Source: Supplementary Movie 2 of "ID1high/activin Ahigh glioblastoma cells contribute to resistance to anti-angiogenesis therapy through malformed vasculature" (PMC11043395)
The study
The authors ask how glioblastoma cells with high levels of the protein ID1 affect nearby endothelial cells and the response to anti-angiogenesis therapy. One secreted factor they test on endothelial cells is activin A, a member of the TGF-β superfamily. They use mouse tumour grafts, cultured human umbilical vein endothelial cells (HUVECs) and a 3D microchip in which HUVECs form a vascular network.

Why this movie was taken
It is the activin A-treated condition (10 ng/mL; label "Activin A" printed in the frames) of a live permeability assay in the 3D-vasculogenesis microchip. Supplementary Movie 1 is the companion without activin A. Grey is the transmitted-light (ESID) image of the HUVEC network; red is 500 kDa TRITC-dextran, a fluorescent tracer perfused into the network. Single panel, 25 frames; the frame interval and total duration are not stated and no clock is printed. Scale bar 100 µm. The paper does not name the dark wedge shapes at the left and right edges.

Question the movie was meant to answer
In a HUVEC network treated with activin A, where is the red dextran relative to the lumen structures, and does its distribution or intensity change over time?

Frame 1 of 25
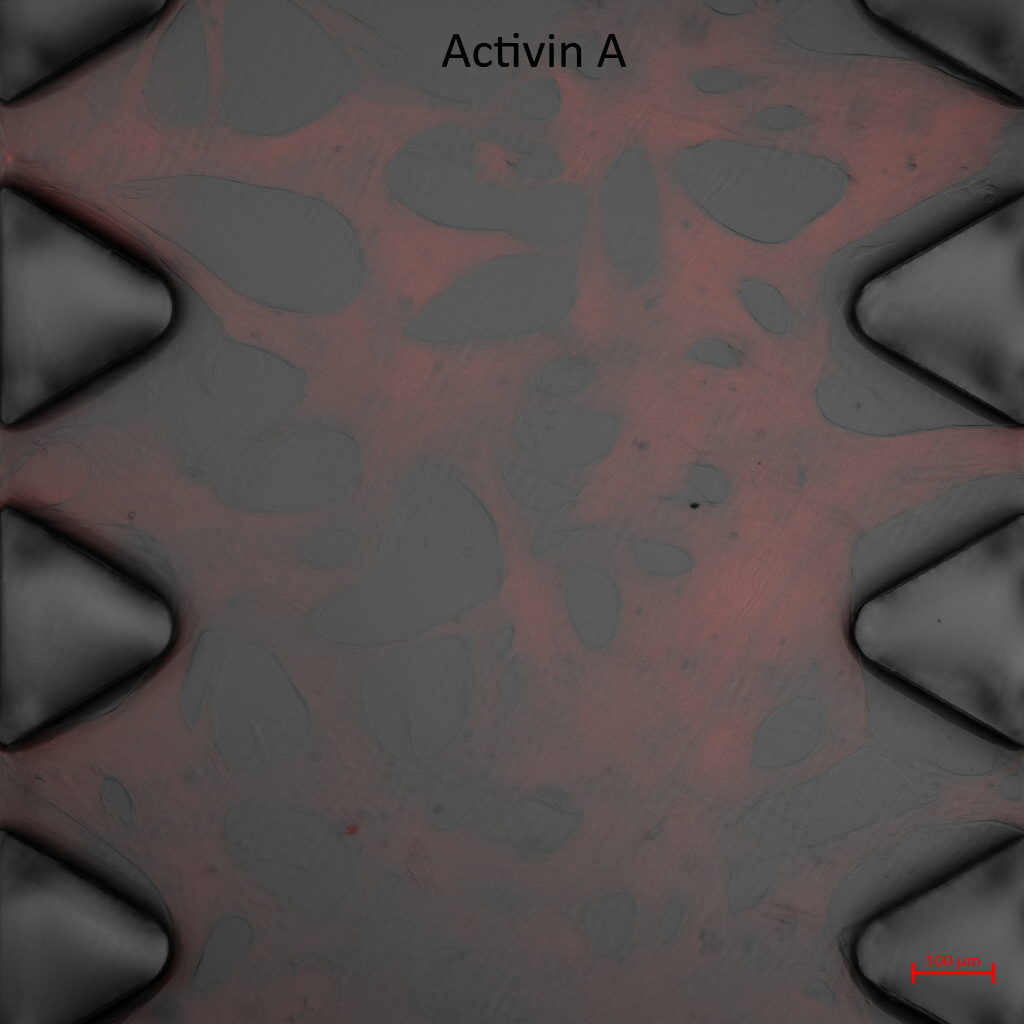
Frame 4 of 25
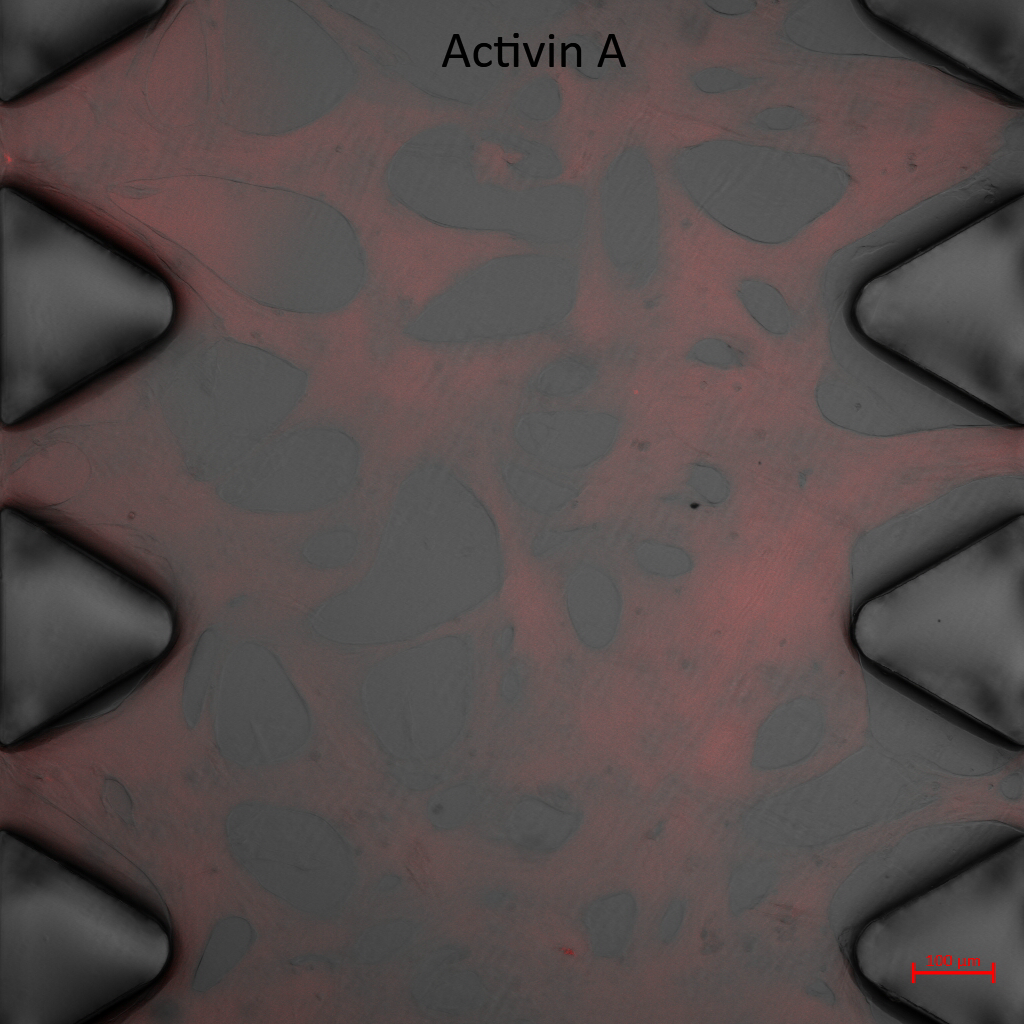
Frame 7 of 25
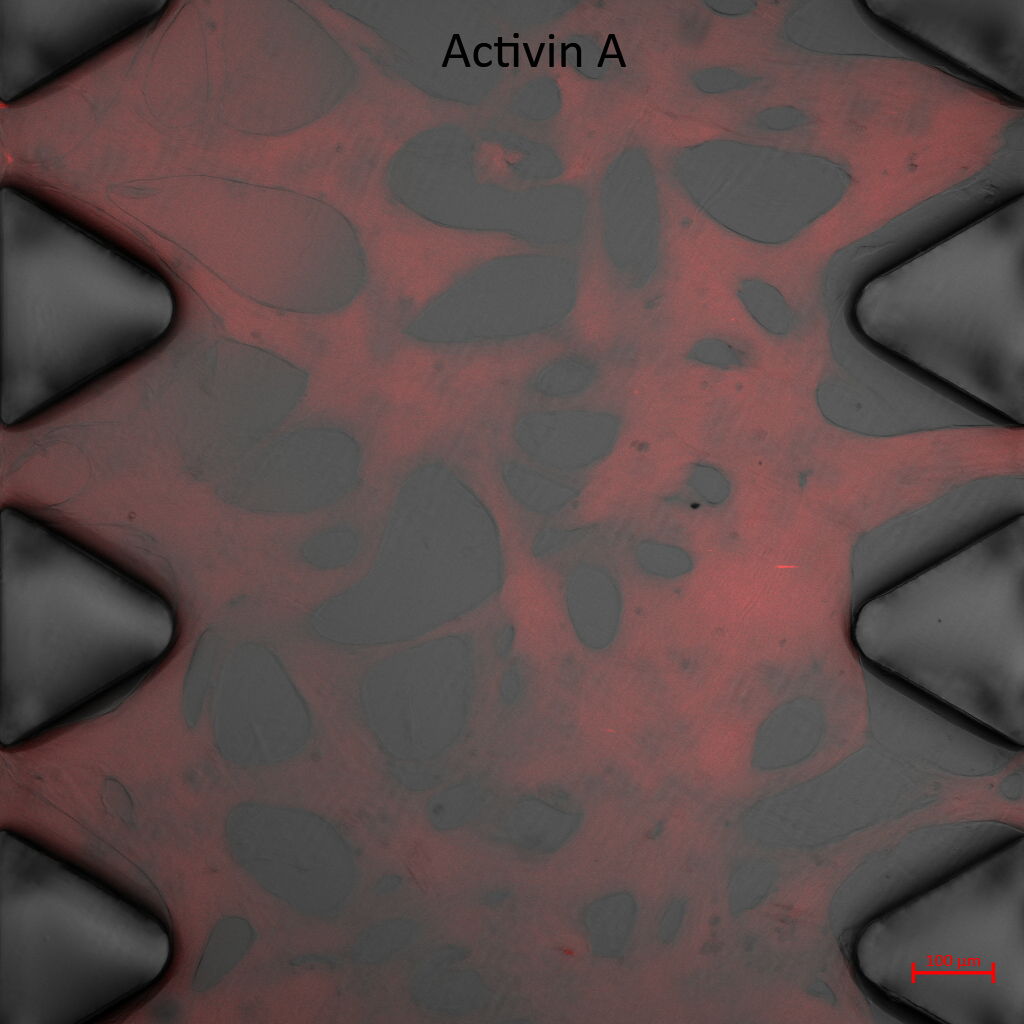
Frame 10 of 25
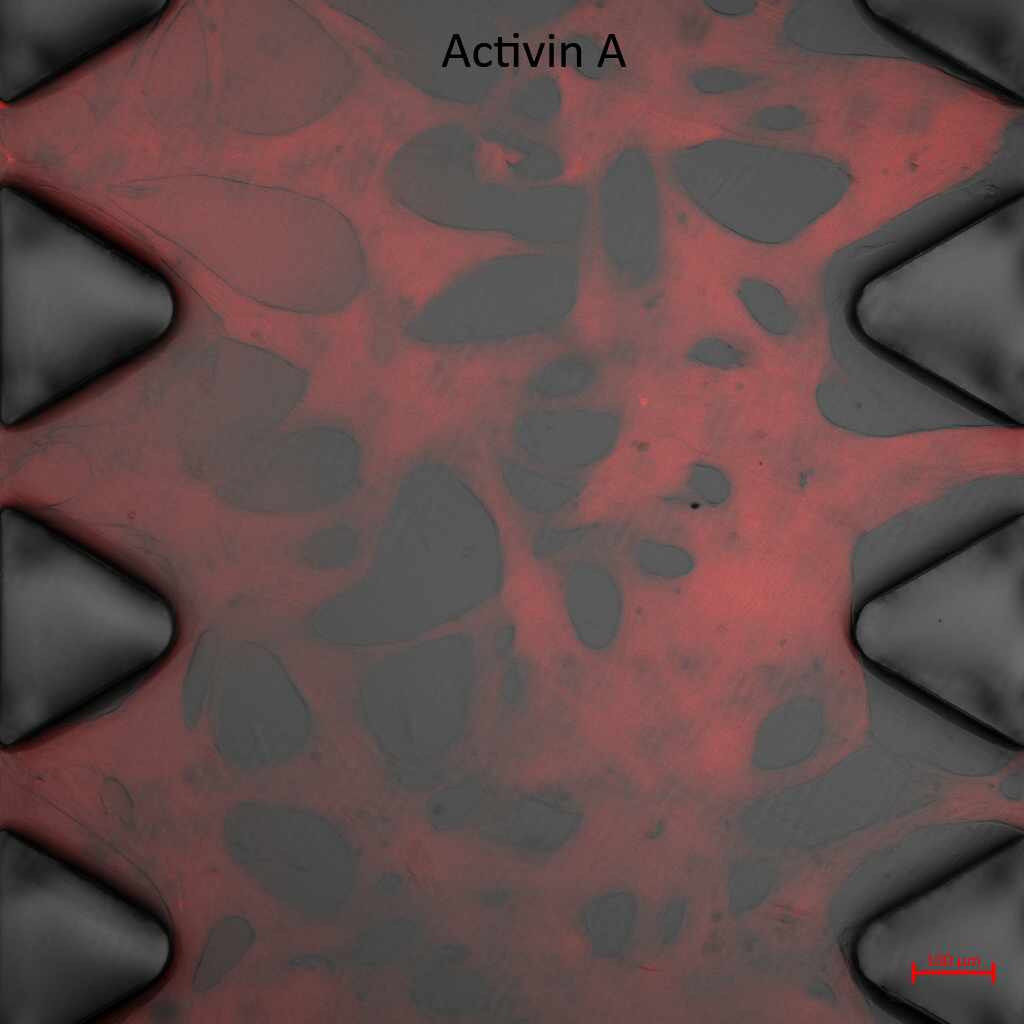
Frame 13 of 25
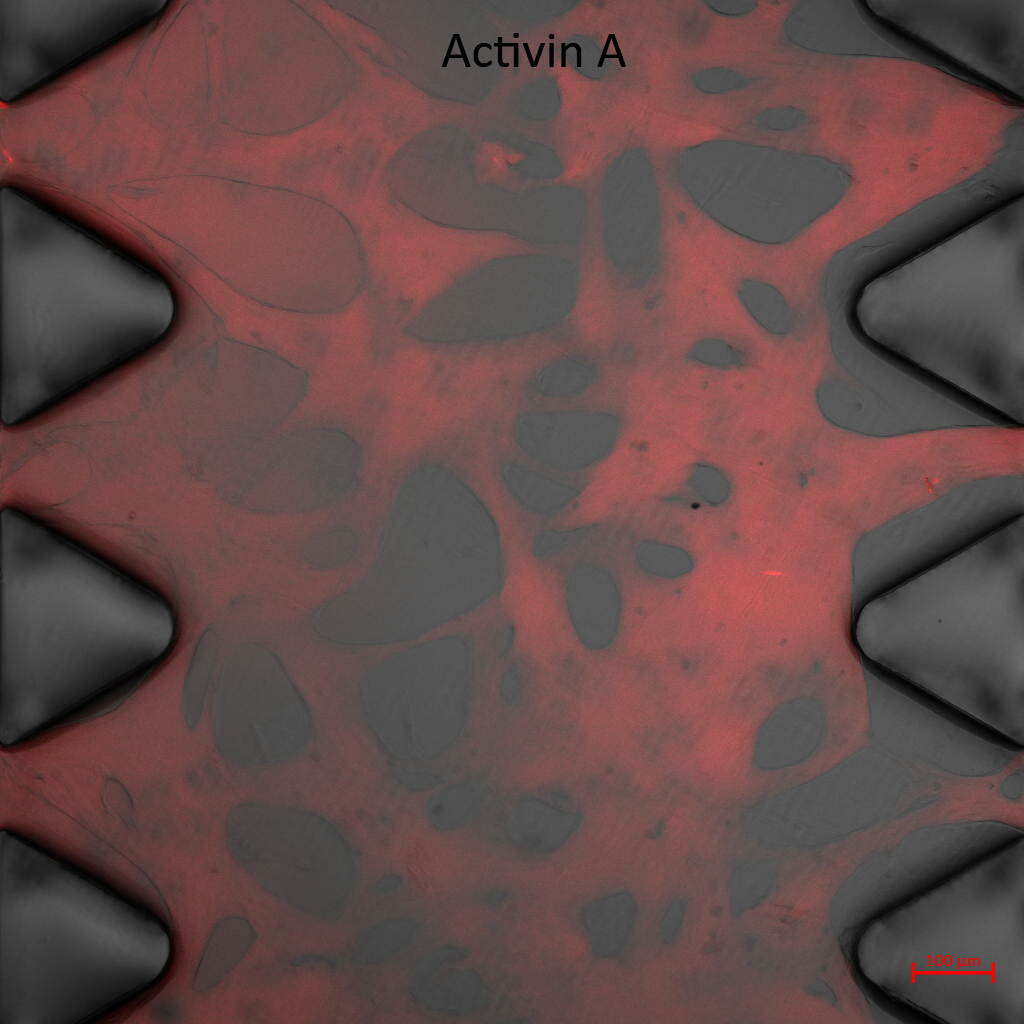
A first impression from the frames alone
Gel outshines its flanking vessel while central lumens dim. Seen: tracer is already in the tapered end at frame 1 and advances inward through frames 2-4. Over the same frames the central lumens look slightly dimmer before brightening from frame 5, and the tapered gel is brighter than the lumen beside it. Established: passive leakage from a vessel cannot raise gel above that vessel's concentration. Inference: this gel is probably fed from a more concentrated source, most simply the side channel through an unsealed gel edge, so this island may not report endothelial permeability at all. A thicker tracer layer in the gel could also make it look brighter.

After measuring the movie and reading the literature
One gel pocket briefly outshines its neighbouring vessels
In this vessel-on-a-chip movie, dye fills one gel pocket from its pointed end near the chip edge and for a few frames is brighter there than in the vessels beside it, which suggests, without proving it, that the dye came in from the side of the chip rather than through those vessel walls.

What is missing comes first: the movie has one optical plane, no view of the media channel and no endothelial stain, and a continuous bright path from the image edge to the island was looked for and not found. The source of the tracer is therefore inferred.

The assay asks whether activin A makes HUVEC vessels leak a 500 kDa dextran into fibrin. Passive leakage should not raise gel above the vessel that feeds it. The first reader saw one teardrop island, by the upper left post, that seemed to break this rule.

The pixels confirm the sight, with limits. At frame 1 the tapered end is dimmer than its neighbours. In frames 2-7 it is brighter than the flanking lumens, by 14 units (95% CI 11.7-16.2) at frame 3. Only at frames 3-4 does it exceed 99.9% of masked lumen in that part of the field. Tracer moves in from the tip, and the upper wall holds a tenfold step at frame 2. Central lumens dim over frames 1-3 and recover from frame 4. The strong early excess is a single event: a uniform test finds gel above the ring mean in 2 of 22 regions, and above the brightest tenth of the ring only marginally and late in one; the control gives 0 of 25.

Depth could make gel look brighter. One constant depth factor fits poorly, because the early rise predicts far too bright an end, but a misfit of about three units in the best full fit does not exclude it.

Across the field, filling falls from left to right (Spearman -0.87, 22 regions; -0.90 in the 9 not touching posts), and 14 of 16 entered regions first fill on their left half. This suits entry from the left channel, but leakier vessels on the left would look similar. In those 9 regions filling also tends to follow lumen brightness (rho 0.65, p=0.058), and the control, hardly loaded on its left, also fills more on the left with only 1 of 6 regions left-entered.

The methods are consistent with an unsealed gel edge: side-wall HUVEC seeding is described for the angiogenesis chip, not this one. Entry from the channel is the leading reading for this island, at about even odds; a vessel hole fed from another depth is next.

The paper reports the red gel as leakage. Its SNAI2 knockdown and TEER data do not rest on this movie, and its claim is not overturned. Tracer entering gel from a channel is a recognised hazard. What is new is one measured example, a caution for reading this movie.

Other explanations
(a) A vessel hole at or near the tip fed by a brighter lumen stream at another depth (0.25). For: focal entry; lumens overlap the tip. Against: no visible lumen there is bright enough at f3-f4. Cannot be tested in one plane.

(b) Depth only: thin lumens beside full-height gel (0.18). For: late taper/lumen ratios settle at 1.1-1.4 for four of five references; the all-frame fit to the left gap is not far off. Against: ratio to the lumen above goes 1.75 (f3), 1.05 (f8), 1.24 (f15); early fits overpredict the end.

(c) An earlier bolus held in gel while lumens are diluted (0.05). For: lumens dim in f1-f3. Against: gel still rises in those frames. Frames before f1 are unknown.

(d) Broad activin A barrier loss (0.02 for this early event). For, field-wide: Fig. 3A activin A end-point fields are filled throughout; in the 9 regions away from posts filling tends to rise with ring brightness (rho 0.65, p=0.058). Against: several right-side islands stay dark beside bright lumens.

(e) Display, drift, bleaching: not supported.

For the left-to-right filling pattern, vessels that are leakier on the left are an equal rival to channel entry.

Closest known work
Nearest, PMC5556097 (opened): HUVEC network between microposts in fibrin. Same: before lumens open, FITC-dextran added to the channel forms a gradient in the gel; permeability is measured only where lumens cover all spaces between posts, so tracer is assumed to stay in lumens. Differs: a design precaution, no gel-over-lumen transient, no activin A. Left as new: one measured transient in one island of a published movie.

PMC8705798 (opened): HUVECs added on both gel side walls; no tracer bypass reported in the passages read.
PMC12821219 (opened): models flow through gel around vessels; IL-1beta raises permeability.
PMC10218593 (opened): activin A at 50 ng/mL had no effect on basal permeability of retinal endothelial cells and limited VEGF's effect; other cells and dose.
PMC6944695 (opened): stromal support of networks; nothing on bypass in the passage returned.

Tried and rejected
Drift, saturation, duplicate frames as cause: rejected. Constant depth factor as sole cause: disfavoured, not excluded. Early excess as a general property of left islands: not supported by the 22-region test. Filling independent of lumen brightness: true for 22 regions (rho 0.02), not clear for the 9 away from posts (rho 0.65, p=0.058), so not claimed. Continuous bright path along the post: not found. All post-touching gel fills: false. Control as clean negative: rejected, loading differs. Control filling also falls with x (rho -0.67, n=25) but is mostly not left-entered (1 of 6), so position dependence alone does not prove channel entry. Real front speed: no frame interval. Searches found no report of this exact effect.

